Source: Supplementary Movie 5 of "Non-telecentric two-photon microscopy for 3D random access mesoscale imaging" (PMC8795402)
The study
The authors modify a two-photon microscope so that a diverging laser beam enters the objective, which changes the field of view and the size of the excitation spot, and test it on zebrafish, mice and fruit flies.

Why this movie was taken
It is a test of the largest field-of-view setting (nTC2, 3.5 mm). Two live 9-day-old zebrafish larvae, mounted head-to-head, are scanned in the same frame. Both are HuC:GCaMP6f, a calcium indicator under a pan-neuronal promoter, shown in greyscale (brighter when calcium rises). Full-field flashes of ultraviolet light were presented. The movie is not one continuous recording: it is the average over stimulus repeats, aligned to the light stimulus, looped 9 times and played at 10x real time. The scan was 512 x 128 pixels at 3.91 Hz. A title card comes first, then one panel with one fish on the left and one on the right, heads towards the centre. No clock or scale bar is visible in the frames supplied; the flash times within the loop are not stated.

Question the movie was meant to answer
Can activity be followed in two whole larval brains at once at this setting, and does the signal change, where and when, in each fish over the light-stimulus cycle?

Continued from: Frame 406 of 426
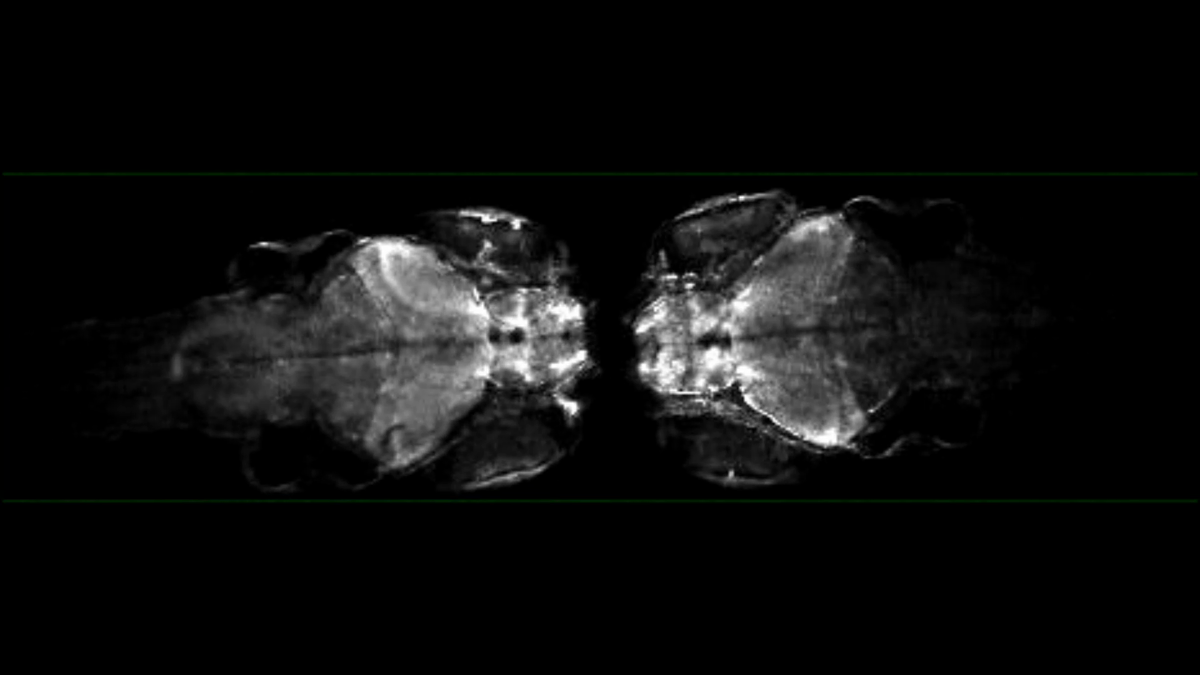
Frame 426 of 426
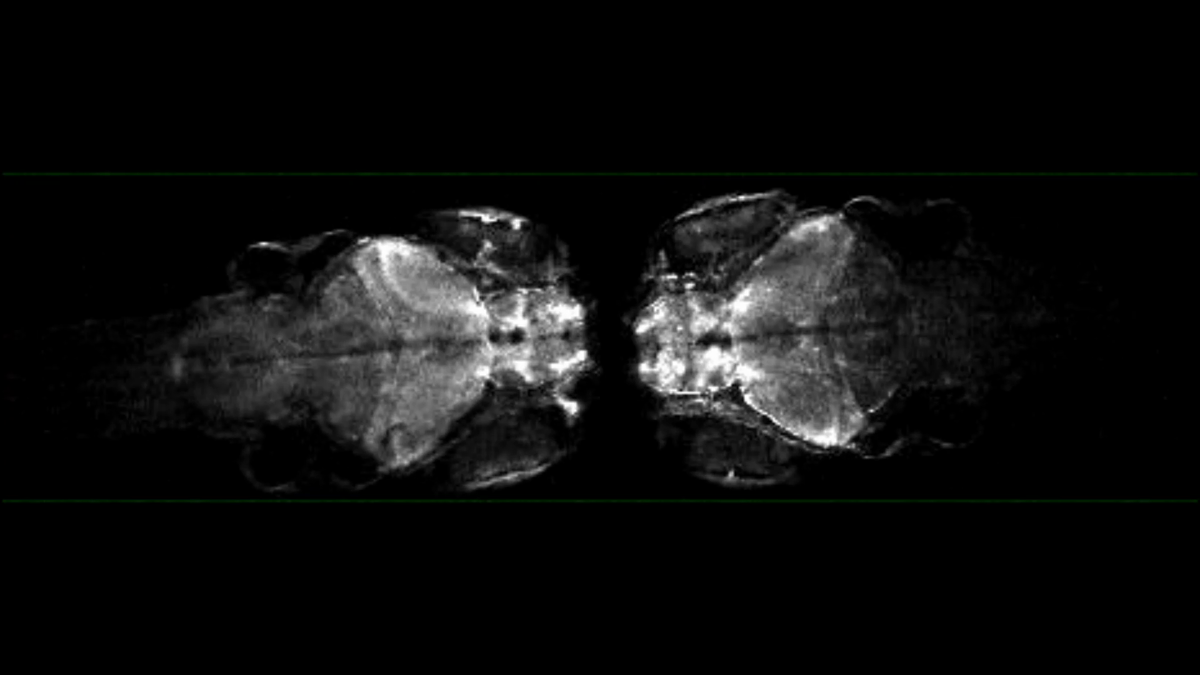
Both brains begin the last replay of the response and are still active when the movie stops. After about nine quiet frames the front tecta of both fish brighten from about frame 416 and peak near frame 419. The medial tecta and both hindbrains follow, with peaks near frame 421. At the final frame the front tecta have dropped to a low shoulder, the medial tectum is still about 26% above rest in the right fish and 13% in the left, and the right forebrain spots are near their highest.

The movie ends on the last, grainiest scan of the averaged cycle, partway through the response. The whole sequence suggests that light excites the tectum of both animals within the same second, followed in the right fish by hindbrain and then forebrain. The front medial tectum brightens slightly throughout, with no suppression visible. The flash time is not shown, so the response can be called locked to the stimulus cycle but not assigned to light onset or offset, and its repeatability across trials cannot be judged from one mean.

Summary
In larval zebrafish generally, retinal ganglion cells carry light signals mainly to the opposite optic tectum, and firing neurons admit calcium, which brightens GCaMP6f. Both brains are visible from frame 91. Each averaged cycle holds 62 scans, about 16 s, replayed every 37 movie frames.

Once per cycle both brains respond. In the first full example, the front half of the tectum brightens on both sides of each fish from about frame 118. It peaks near frames 120 to 122, about 24% above rest in the right fish and 12% in the left, then drops within about 1.5 s to a lower shoulder. The medial tectum peaks near frame 123, about 40% and 16%, and fades over several seconds. The right hindbrain rises by about 27% and the left by about 6%. Right forebrain spots climb slowly to about 8% by frame 128. All regions are at rest from about frame 139 to 153. This fits visual drive entering the tectum and then spreading to other centres, with firing that tails off. The loops replay one mean, so they are not independent responses.

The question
Yes, within limits. At this setting activity can be followed in two brains at once, and both change at the same point in the cycle. The rise is seen in frames 117–122, 154–160 and 415–421, and the fade in frames 128–139, 318–325 and 393–400. The front tectum leads, the medial tectum and hindbrain follow by about half a second, and the right forebrain by about a second. The average is smoothed over roughly 1 s, so these gaps are approximate. The eyes, outer tectal margin and left forebrain stay nearly flat, and neither brain shifts, so leaked light and movement are poor explanations. The kymograph misses the response because its line lies outside the active part of the left tectum. The flash time is not shown, so light onset cannot be separated from offset. Percentages are of displayed brightness and are least certain in the dim right hindbrain.

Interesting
The response is transient in the front tectum but sustained beside the midline. The medial site could be periventricular tectal neurons or the torus longitudinalis, part of a circuit that signals luminance in other work (PMC8788132). I am confident of the time courses, unsure of the cell type. Finer imaging with regional labels and varied flash durations could identify the cells and separate ON from OFF responses.

The right forebrain responds late, at spots that are probably telencephalon and perhaps habenula. In other larvae, flashes excite dorsal telencephalon (PMC4548223) and light changes excite habenula (PMC5670518). Silencing the thalamus or tectum while imaging forebrain would test which route carries the delayed signal.

The left fish responds at the same time but more weakly, with little hindbrain and no detectable forebrain change. The two animals may differ in imaging depth, behavioural state or habituation. Volumetric scans, single-trial traces and swapping the fishes' positions would distinguish these.

